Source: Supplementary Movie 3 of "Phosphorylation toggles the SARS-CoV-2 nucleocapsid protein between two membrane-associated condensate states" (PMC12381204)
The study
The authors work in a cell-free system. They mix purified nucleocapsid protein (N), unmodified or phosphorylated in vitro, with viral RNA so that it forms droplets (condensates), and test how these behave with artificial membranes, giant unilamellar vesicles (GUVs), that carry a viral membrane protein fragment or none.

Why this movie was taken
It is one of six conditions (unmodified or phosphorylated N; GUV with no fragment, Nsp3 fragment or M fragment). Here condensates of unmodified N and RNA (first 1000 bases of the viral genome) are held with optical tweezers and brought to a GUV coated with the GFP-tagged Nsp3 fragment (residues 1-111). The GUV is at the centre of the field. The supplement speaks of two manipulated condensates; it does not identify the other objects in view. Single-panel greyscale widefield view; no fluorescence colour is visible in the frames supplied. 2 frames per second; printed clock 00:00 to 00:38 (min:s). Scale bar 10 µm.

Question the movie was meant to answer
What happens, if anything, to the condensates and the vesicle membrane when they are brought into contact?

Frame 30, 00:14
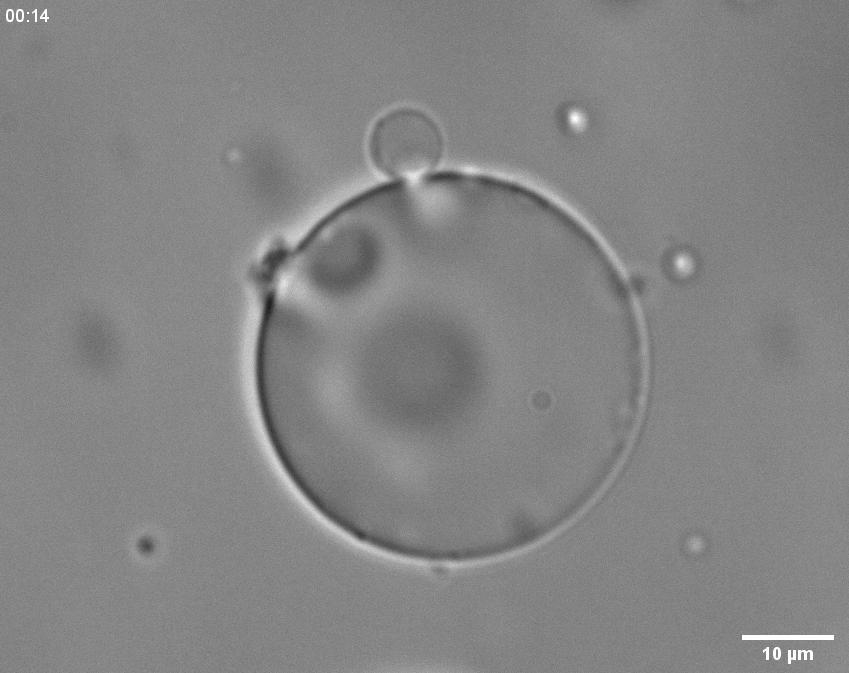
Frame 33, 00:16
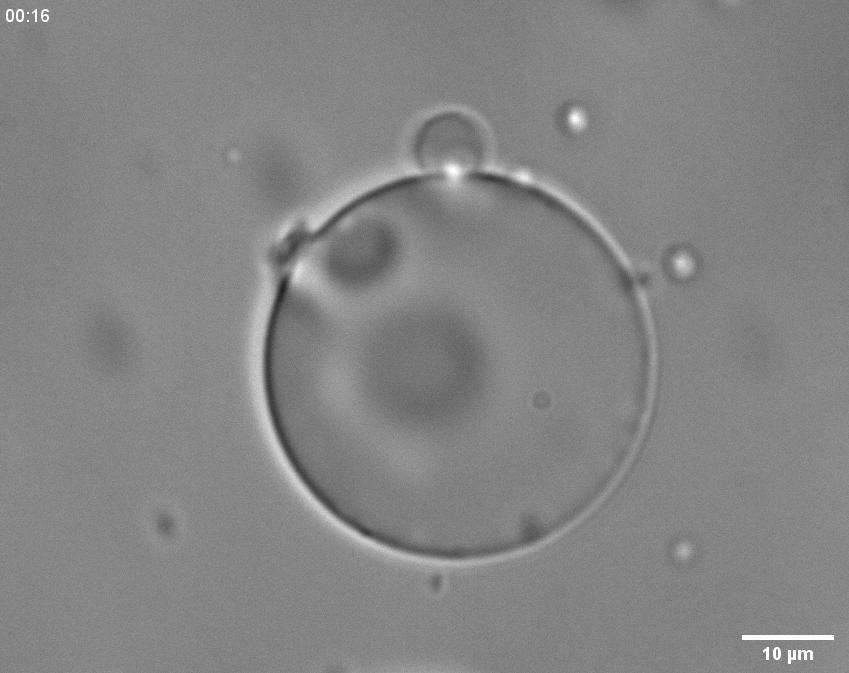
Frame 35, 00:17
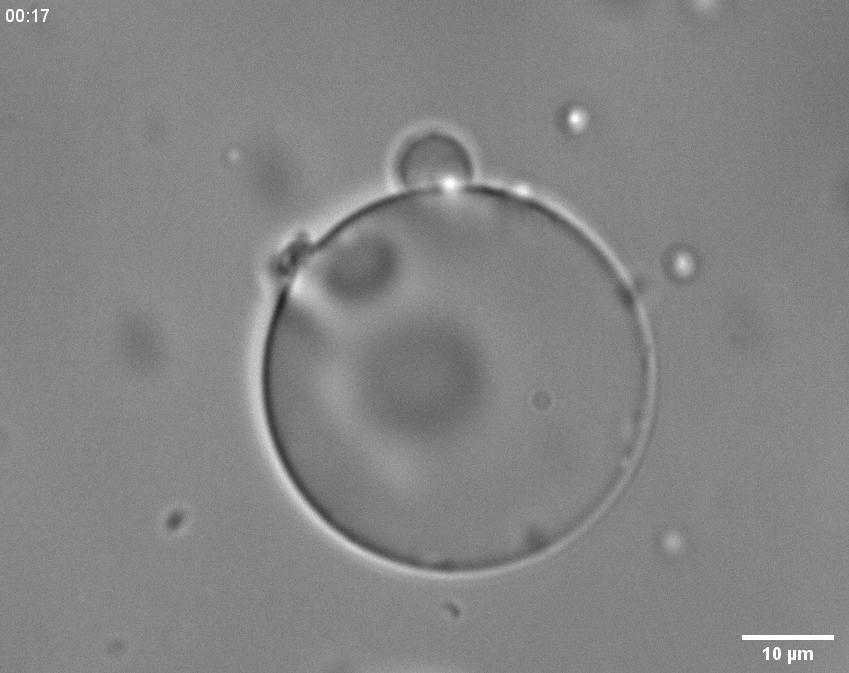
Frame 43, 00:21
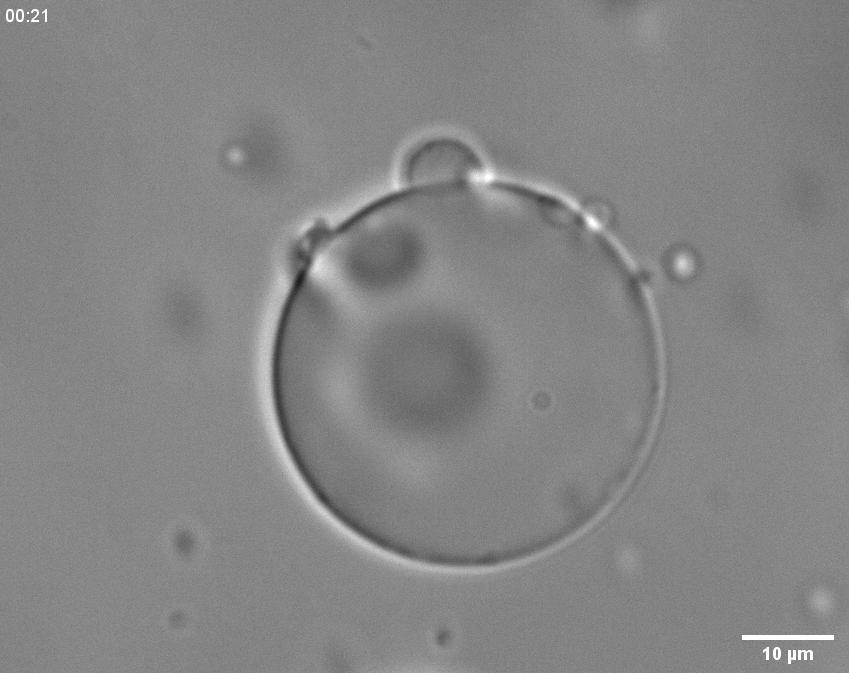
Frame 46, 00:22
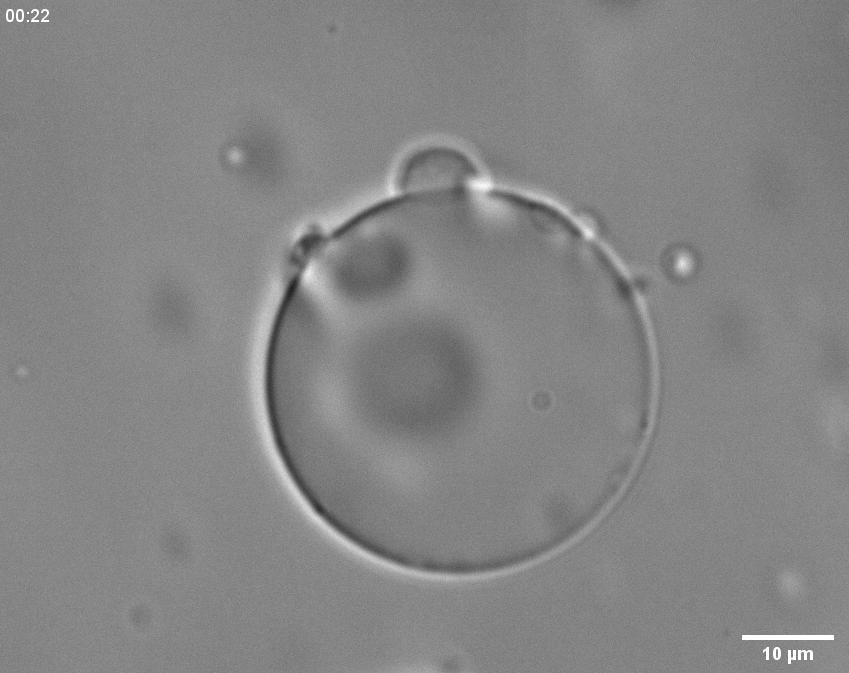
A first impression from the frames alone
A particle stays fixed beyond the upper left from 00:13, suggesting the first trap was moved away from the pair and left on. The frames show a bright dot appearing faintly at about 00:13 and keeping the same place to 00:38, while the GUV shifts and other particles drift. A blurred dark body nearby ends closer to it. Note 20 used a nearly still upper-left particle as evidence that flow varies with depth. If this is that particle, a parked trap explains its stillness better. Inference: the trap that delivered the pair may have been withdrawn to this place and later caught debris. The pair's continued hold on the membrane would then not depend on its trap, which strengthens adhesion and removes an argument against restraint of the GUV by the link at 00:38. The dot's fixed place is clear; its identity as a trap is not.

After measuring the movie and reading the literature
A parked laser trap probably catches passing droplets
A bright dot that appears beside one vesicle and stays still is very probably a small droplet caught in an unused laser trap. A second droplet joins it about 6 seconds later, but nothing proves that this trap is the one that delivered the first pair.

The decisive record, the tweezer log, is not available, so no trap is seen directly and everything here comes from one dot in one movie.

The movie asks whether droplets of nucleocapsid protein and RNA, carried by laser tweezers, stick to a vesicle coated with an Nsp3 fragment. If the dot marks the trap that delivered the first pair, that pair must be holding on by itself.

The dot is real. Its site is empty through frame 25, shows a blur at frame 26 and a sharp dot from frame 27 to 77. Its scatter is tens of nanometres, near that of two other fixed dots. It ignores the vesicle, which wanders over 32 pixels. A blind search finds three such sites, and only this one starts late.

The first reader missed a joining event. A dark droplet arrives in frames 38-39; at frame 40 the dot takes its largest brightness step of 45 tested. Bodies join at all three fixed sites, though the right one darkens rather than brightens. Stillness alone would not settle the matter, since a blurred body in Movie 1 is as still. Stillness, focus level and capture together make a trapped particle about 92% likely.

Which trap it is remains untested. The vesicle's first spell of jitter ends by about frame 22, just before the dot appears, and the dot lies 1.9 pixels from the pair's interpolated path, a match that about 1% of random positions would reach within 3 pixels. But that test was chosen afterwards, and an always-on empty trap would look the same. I put re-parking at 50%.

Whether the pair was pinned can be asked separately. In frames 42-58, while the vesicle is drawn toward its upper right contact, the pair follows at slopes of 1.06 and 1.25. That speaks against a fixed trap on the pair, not against one moved by the operator. Correlations are weaker in other spells, and the pair shifts about 16 degrees round the vesicle. The dark body was there from frame 1, settles 2.5 µm away and never joins, so it is weak evidence.

Figure 2d crops the field too tightly to show the dot, and Supplementary Figure 10 does not help. The reviewer response says low-power tweezers hold condensates in the imaging plane. A signal rise and shift on second capture is known for beads (PMC8967920). No other movie was shown to repeat the event (0 of 5, incompletely searched). This is ordinary instrument behaviour that helps in reading the movie.

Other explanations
1. Particle stuck on a chamber surface, about 4%. For: fixed place; Movie 1 has an equally still blurred body. Against: in focus with the GUV equator, appears mid-movie, shifts about 1.3 px as a droplet joins.

2. Empty-trap reflection with no particle, about 2%. For: fixed spot. Against: onset through an arriving blur, brightness jump exactly as a droplet arrives.

3. Camera dust or display artefact, under 1%. Against: absent in frames 1-25.

4. Particle tethered to the GUV, or free, about 1%. Against: slope near 0 against GUV motion; a free blurred body at the left travels over 100 px.

5. Within the trap reading, a different trap, always on or newly set: about 50%. For: two other fixed dots exist from frame 1. Against: only the timing and path coincidence.

6. Dark body drawn in by the trap, about 30%, against drift or settling. For: its scatter falls by about half in frames 65-77. Against: it never sharpens or joins and ends 2.5 µm away.

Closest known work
PMC8967920 (opened, passages), the nearest: a second bead dragged into an occupied trap gives a sudden signal rise and shifts the mean position. Same: rise and shift on second capture. Differs: polystyrene beads, femtosecond trap, backscatter. Left as new: only that it happens unplanned beside this GUV, which is not a new principle.

PMC12381204 (source, opened): holding condensates near GUVs. Differs: this site is not mentioned.

PMC8514506 (opened, passages): trapped beads probe condensate droplets. Differs: no unplanned capture in the passages read.

PMC9215165 (not opened): tweezers deliberately merge droplets.

PMC9839740 (not opened): multi-particle laser trapping.

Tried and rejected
Pair tracking in frames 10-22: template jumped (match down to 0.48), not used.

Slope near 1 as proof of release: rejected, since an operator-moved trap dragging the GUV gives the same. Only frames 42-58 argue against a fixed trap.

Brightening as a general mark of capture: rejected, 2 of 3 sites only.

Stillness alone as proof of a trap: rejected, because a blurred body in Movie 1 is as still.

Dark mark near (541,400) as a camera reference: too faint.

Search of all movies in one script gave no output; rerun on the main movie and Movies 1-2.

